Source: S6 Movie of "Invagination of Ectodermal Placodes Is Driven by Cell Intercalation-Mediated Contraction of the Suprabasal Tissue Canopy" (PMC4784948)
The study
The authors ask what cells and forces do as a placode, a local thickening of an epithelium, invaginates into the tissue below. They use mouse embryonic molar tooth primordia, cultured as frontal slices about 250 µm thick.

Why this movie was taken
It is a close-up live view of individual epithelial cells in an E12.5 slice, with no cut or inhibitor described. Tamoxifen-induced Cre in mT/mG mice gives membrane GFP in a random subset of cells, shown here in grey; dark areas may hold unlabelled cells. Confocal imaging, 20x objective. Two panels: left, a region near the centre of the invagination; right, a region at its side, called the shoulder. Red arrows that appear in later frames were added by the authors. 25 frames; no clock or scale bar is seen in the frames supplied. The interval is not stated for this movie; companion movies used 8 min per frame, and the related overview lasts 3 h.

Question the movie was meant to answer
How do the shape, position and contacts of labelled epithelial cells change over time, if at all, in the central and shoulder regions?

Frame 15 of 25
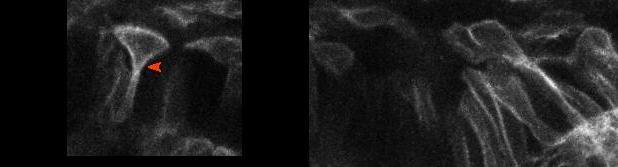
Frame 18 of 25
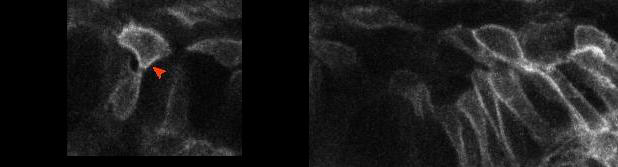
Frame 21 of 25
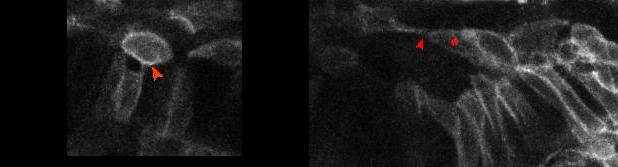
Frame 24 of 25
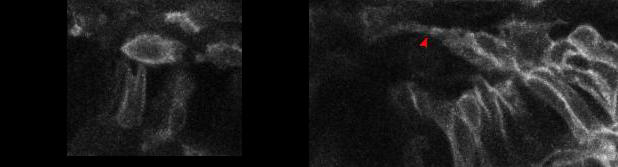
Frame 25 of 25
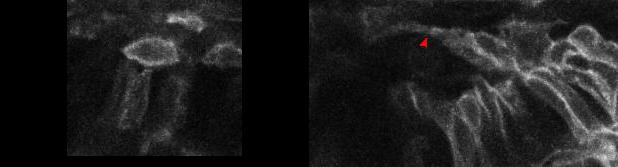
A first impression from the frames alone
Two roof cells that were apart become joined by a thin surface strand. Frames: the starred tip and the flat cell's process start separated, thin and approach in frames 18-20, and form a near-continuous strand by frame 21 that persists to frame 24. Knowledge: a roof that shortens by cells exchanging neighbours must make new contacts along the surface. Inference: this could be such a neighbour gain, converting a leaning shoulder cell into part of a tension-bearing roof. The strand does not clearly shorten, so pulling is not shown, and it could be two overlapping processes.

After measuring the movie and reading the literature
Tooth-bud shoulder cell touches a roof cell
In one filmed case in a growing mouse tooth bud, a leaning edge cell and a flat roof cell come to look joined by a thin strand, as the authors themselves marked and described; whether they adhere or pull was not tested.

What cannot be tested comes first: there is no z-stack, no second colour, no junction marker and no cut on this strand. The claim rests on one pair of cells in one optical section.

In the shoulder panel a leaning cell, starred by the authors, faces a flat surface cell. The first reader said that the two start apart and become joined by a thin strand. The pixels agree. With the red marks masked, a fixed-threshold scan along the roof finds a gap in 6 of 6 frames from 14 to 19 and none in 5 of 5 from 20 to 24. At a stricter threshold dips of one or two pixels survive in frames 20 and 21, so the join is secure only from frame 22. The ridge brightens about threefold while background stays level. Between frames 16 and 19 the shoulder side moved about 7-8 pixels and the flat cell's process 2-3, so the shoulder cell did most of the late closing.

The movie is edited: its right panel repeats at the start and end, and frame 9 is out of order. The window in question is intact.

That the strand is a contact is the most likely reading, about 75%. The middle panel of S5 shows the same closing in the same section, so it is not a repeat. Against contact, the top S5 section shows a flat-cell process and a shoulder tip still apart. S5 also shows dim cells beneath the strand, so the dark space is not empty. That the contact turns the cell into part of a pulling roof is not shown: after contact the spacing falls about 5 pixels, near error. I had also seen the flat cell move 18 pixels towards the shoulder before contact, but S5 gives only about 7 on the same scale, so I do not keep it as a finding.

The source paper reports this event. The S6 legend says that the shoulder cell extends a dynamic apical protrusion that contacts the lateral protrusion of a delaminated suprabasal cell, and Fig 2N-Q puts an arrowhead on it. E-cadherin in such protrusions was seen in fixed tissue; the tension evidence is from tissue cuts, inhibitors and nuclear shape. Later work describes related inward protrusions in salivary gland and inward interdigitation in incisor.

The observation is real, and it is what the authors made the panel to show. Nothing about the contact is left as new.

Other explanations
1. Processes overlapping at different depths, or a gap below resolution: about 18%. For: single section; S5 top panel stays separate, although cell identity across sections is uncertain. Against: the two ends meet end to end at one height and the join brightens.
2. Focus or tissue drift bringing a pre-existing strand into view: about 6%. For: the flat cell changes outline at frame 21 (match 0.76) and the deep cell sinks 7 px. Against: stepwise closing over frames 16-20, stable background, mesenchyme moving 3 px at most.
3. Display, splice or annotation artefact: about 1%. Splices lie outside frames 14-24, masking the red marks leaves the result, and S5 middle panel, which has no arrow at this site, also goes from gap to no gap by its frame 21.

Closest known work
PMC4784948 (opened): same event, same movie, same reading; only the gap measurement is added here. PMC7217937 (opened, passages): centripetal apical protrusions of still-anchored outer cells in salivary gland, with cell-lean evidence in early tooth; it concerns invagination before a canopy forms. PMC11192418 (opened, passages): in mouse incisor, lateral suprabasal cells extend centripetally and interdigitate with medial ones, and myosin II is needed for efficient convergence; a different tooth. PMC4760321 (not opened, search result only): stratification and invagination are separable in the molar. Nothing about the contact itself is left as new.

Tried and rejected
Shortening of the strand after contact: about 5 px at most, not convincing. Outward shift of the flat cell: direction repeats in S5 but the size falls from 18 to about 7 px, so I dropped it as a finding. Splice test: repeats at frames 1-3 and 25, disorder at 9, none in the window. Independent repeat in S4 and S5: none found by eye. The thresholded flat-cell centroid (+17 px) used a window cut at x=415, so it is weak support. In S5 the scan at early frames is confused by a dim cell under the strand, which makes gaps look small (frames 15-16).

